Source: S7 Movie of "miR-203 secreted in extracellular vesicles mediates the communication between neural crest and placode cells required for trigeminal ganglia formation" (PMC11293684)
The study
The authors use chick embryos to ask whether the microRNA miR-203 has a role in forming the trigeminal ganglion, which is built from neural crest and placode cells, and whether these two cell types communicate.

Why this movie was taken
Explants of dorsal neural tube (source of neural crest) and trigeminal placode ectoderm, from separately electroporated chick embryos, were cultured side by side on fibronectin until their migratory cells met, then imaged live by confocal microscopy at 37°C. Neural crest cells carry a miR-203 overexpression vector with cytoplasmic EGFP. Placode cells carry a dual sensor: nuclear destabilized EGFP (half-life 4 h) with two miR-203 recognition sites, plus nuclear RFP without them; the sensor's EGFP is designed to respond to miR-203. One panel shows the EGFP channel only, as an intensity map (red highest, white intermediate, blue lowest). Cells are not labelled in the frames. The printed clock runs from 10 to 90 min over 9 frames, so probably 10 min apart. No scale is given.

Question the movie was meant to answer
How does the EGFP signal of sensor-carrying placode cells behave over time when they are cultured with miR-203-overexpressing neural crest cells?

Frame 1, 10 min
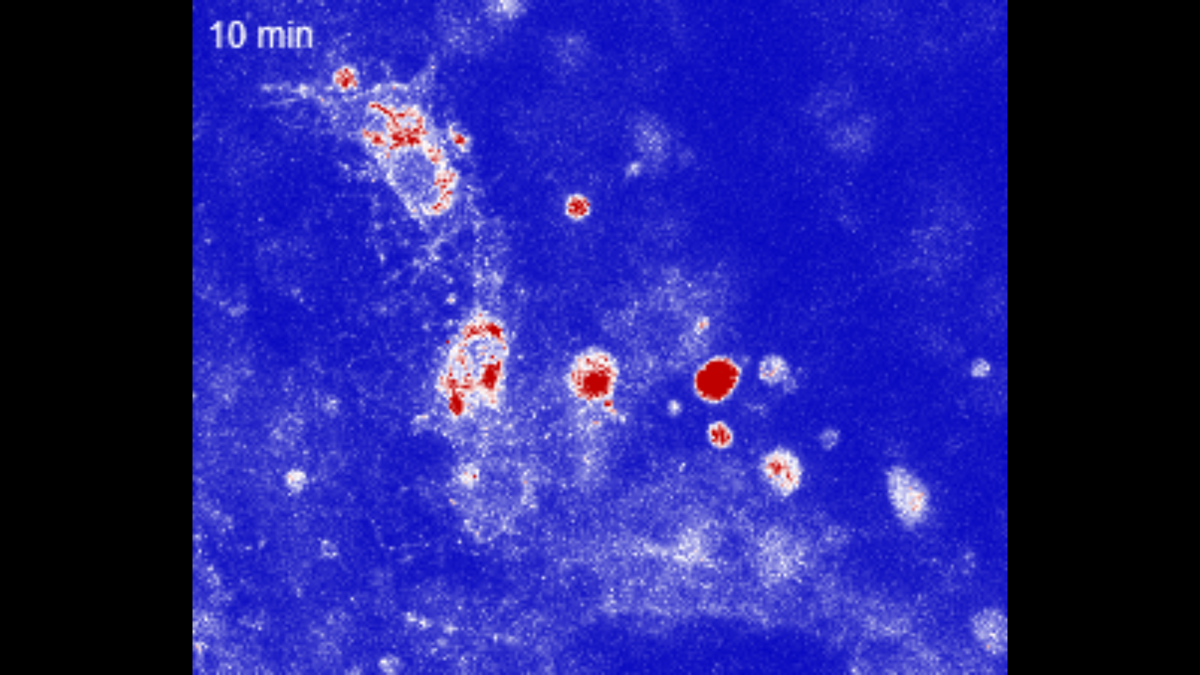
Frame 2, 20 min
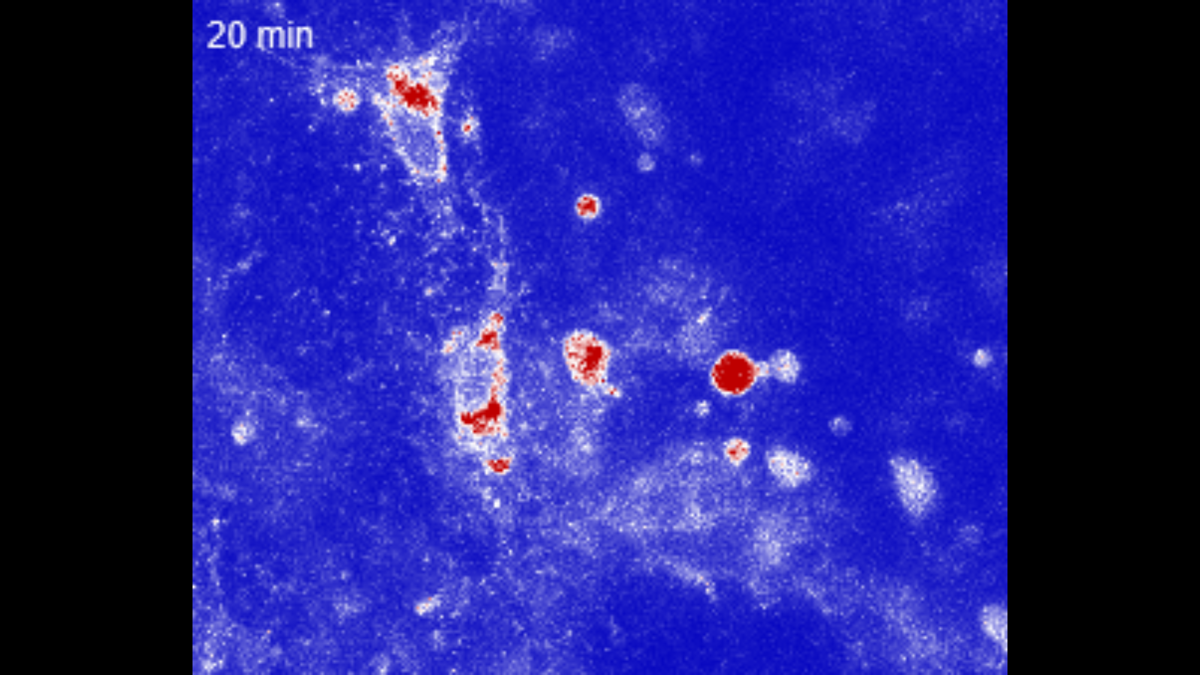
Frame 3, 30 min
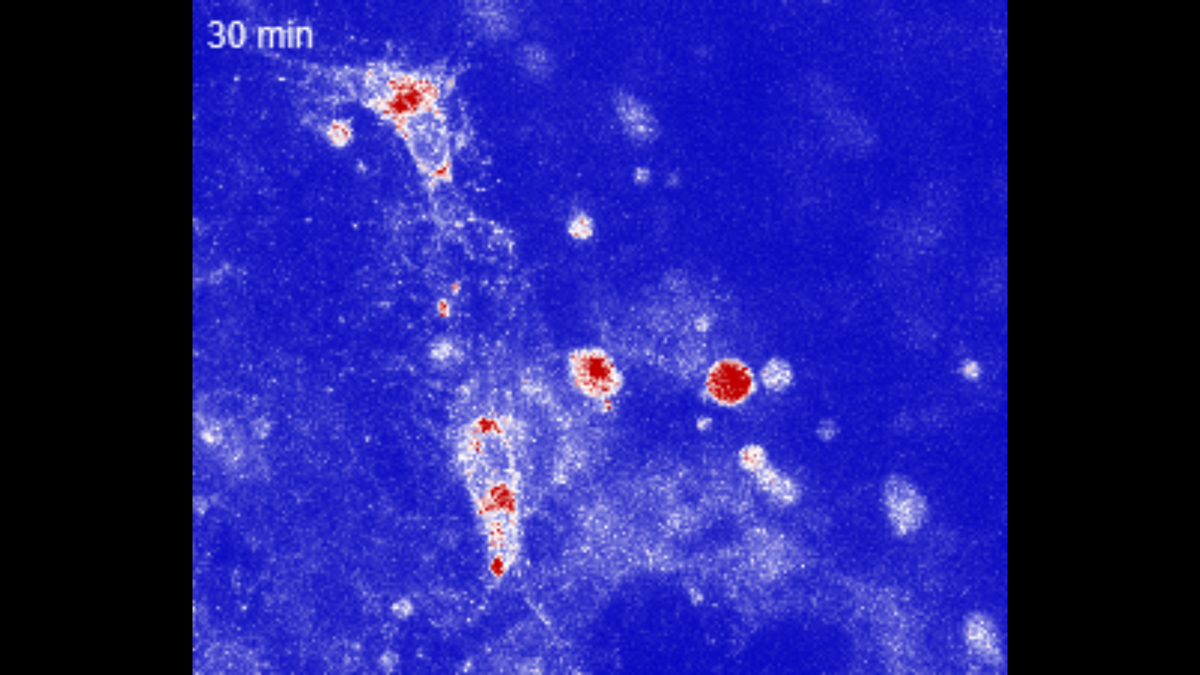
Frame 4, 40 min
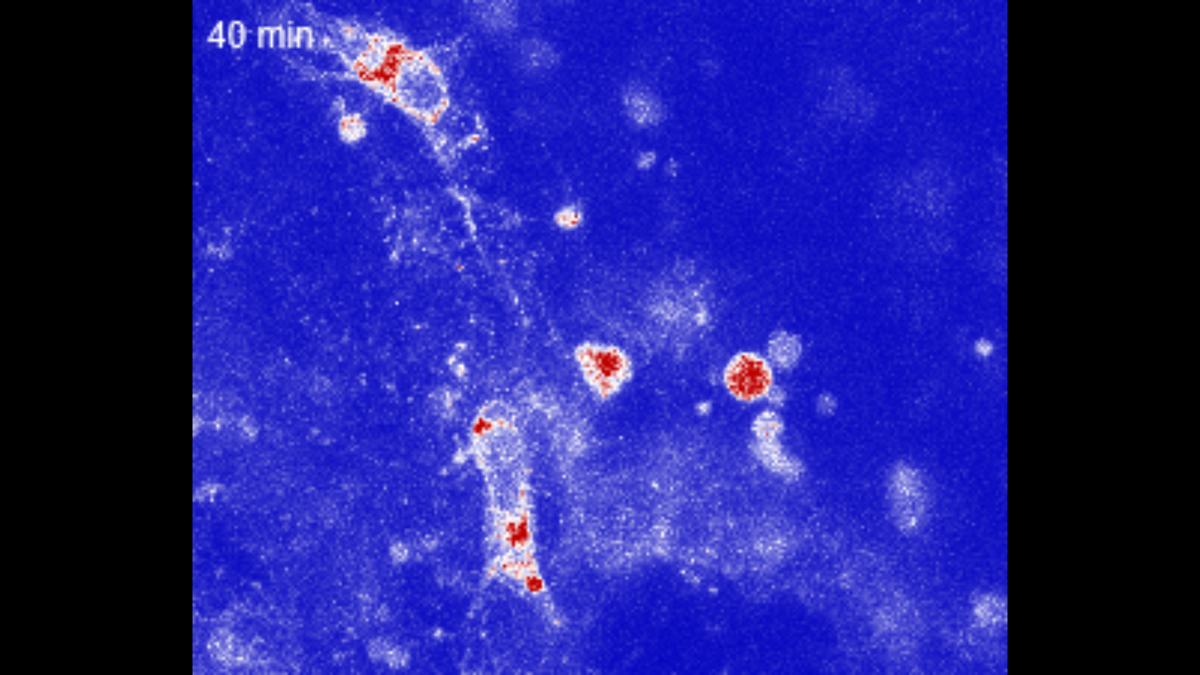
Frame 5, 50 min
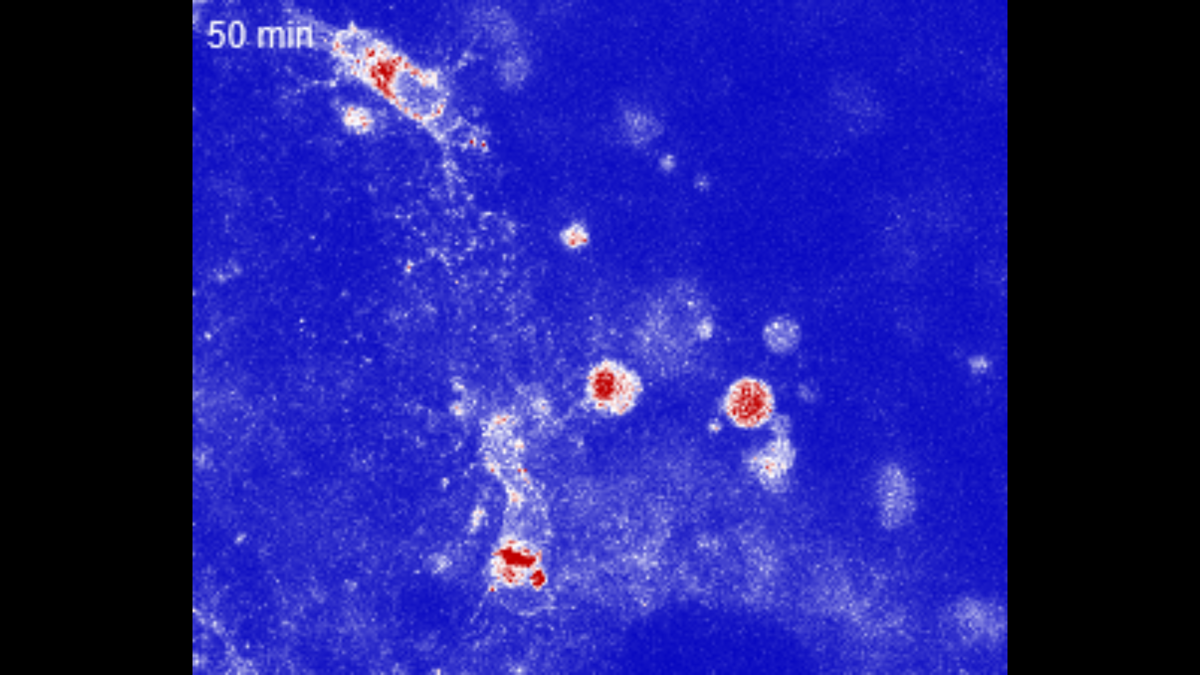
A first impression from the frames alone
The crest cells leave a broad, lasting field of specks, and a straight fibre breaks into beads. Frames: specks fill a band wider than a fibre between the separating crest cells and persist to 90 min. A long thin process at 40 min is a row of specks at 50 min. At 70–90 min the upper cell extends a new margin and a forked process back over part of this field. Established elsewhere: cultured chick cranial crest cells leave retraction fibres and migrasomes and take up migrasomes. Inference: the field could be a miR-203-bearing deposit, a cue guiding the returning cell, or both. None of the specks is seen entering a placode cell, and simple membrane debris explains the same image.

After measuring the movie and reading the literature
Crest cells leave faint membrane specks behind
As two labelled neural crest cells part they leave a faint band of fluorescent specks, most likely the ordinary membrane and vesicle litter shown more clearly elsewhere in this paper; nothing in the movie shows that it carries the microRNA or guides the returning cell.

What cannot be tested comes first: nothing here labels miR-203 or membrane, no placode outline is shown, and one returning cell gives no comparison. So the store and the guidance ideas are untested.

What is seen is modest. Two EGFP-labelled crest cells part, and the ground between them looks speckled. The obvious trap is brightness: noise grows with signal, and diffuse glow elsewhere yields as many raw peaks as the trail. Against a lower-left field of equal brightness, with cells masked, the trail is denser in 7 of 8 frames at the low threshold, 8 of 8 at a higher one and 8 of 8 after noise scaling, about two- to threefold. The brightest peaks show no excess, and noise-scaled counts do not beat the dark fields, where the noise fit is unreliable. A field exists, but it is weaker than it looks.

Two details need trimming. Specks cannot be matched over 10 min (0.38-0.40 against a null of 0.36-0.39), whereas degraded S5 deposits can (0.78 against 0.37). The band lasts; single specks are not shown to. The thin process at 40 min is real and gone by 50 min, but no aligned row of beads follows it, and its lower half was already dotted. The upper cell's withdrawal, re-extension and forked tip are real, in one cell.

Better examples lie beside it. All three other movies opened, S1, S3 and S5, show crest cells among puncta, and in S5 the fibres of two of two crest cells examined turn into puncta. The one empty-vector control shows dense puncta, rows of puncta and straight fibres in the same channel, so in that explant extra miR-203 was not needed. Two sensor cells lie among those specks and stay bright, which shows only that unloaded specks need not dim the sensor.

The best account is retraction-fibre remnants with migrasome-like and small-vesicle deposits (about 75%, inferred). The source paper already reports them as possible EV deposits, migrasomes or retraction fibres, shows them in Figs 4 and 5, and discusses migrasomes and miRNAs in its review reply. The nearest outside paper describes CD63 trails, migrasomes and degrading fibres from chick cranial crest on fibronectin. Migration along trails is known in cancer cells. What remains new is only an unsupported idea, so I score this low. Sensor cells plated on vacated trails, from loaded and empty-vector crest, would test it.

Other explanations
(1) Noise on a dim sheet, or thin lamella and filopodia of the cells still present: about 15-20% as the main cause. For: glow regions give similar raw counts and specks do not persist singly. Against: excess over the brightness-matched field, and visible specks beyond the cell outline at 50-60 min. 
(2) Debris from other or dying cells: about 5-10%. Many round bodies lie in the field; the band follows the crest path. 
(3) Specks carry miR-203 and repress the sensor: untested, about 10% for this field. 0 specks seen entering a placode cell. In the control, 2 sensor cells (PC2, PC3) lie among specks and stay bright, so unloaded specks need not dim the sensor; this does not exclude loaded ones. 
(4) Specks guide the return: untested, about 10%. 1 cell, 1 return, along its own axis and former process, with no comparison. 
(5) Display artefact: unlikely; colours fall on a clean blue-white-red scale. Dimming over time would remove specks.

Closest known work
Nearest: PMC9270958 (opened, passages): chick cranial crest on fibronectin leave CD63-pHluorin trails, migrasomes, intact and degrading retraction fibres, nucleic-acid stain in large vesicles, and take up a migrasome. Same cell, substrate and structures; no placode partner, no miR-203, other label. What is left as new: only the untested miR-203 load and guided return. 
PMC11293684 (source, opened): same system, deposits and placode uptake. 
PMC7190671 (opened, passages): HT1080 cells extend over and migrate along pHluorin-CD63 trails; same guidance idea, cancer cells. 
PMC10431708 (opened, passages): fibroblast tracks from retraction fibres guide cancer cells; pearling noted. 
PMC5674152 (opened, passages): retraction fibres break and migrasomes stay attached; more on fibronectin. 
PMC8026638 (title only): migrasomes transfer mRNA and protein. 
PMC8257581 (abstract only): long-lived spatial memory guides cells. 
PMC10055076 (abstract only): preprint of the source.

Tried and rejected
First reading, that the trail is about tenfold richer than the right field, was dropped: that field is much darker and specks rise with brightness. The noise-scaled count is kept only where brightness matches. Tracking single specks failed against a flipped null while degraded S5 passed. Global shift correlation gave weak, inconsistent peaks. Aligned beads at 50 min on the 40-min fibre: nothing above neighbouring frames. Unmasked counts were replaced by masked ones because the returning lobe inflates late counts. Outlining the upper cell at threshold 75 picked another object at 10 min; threshold 90 was used. Tests that cannot be run here: content of specks, uptake (no RFP or membrane channel), guidance (one event), and the control as a time series (only three stills printed).

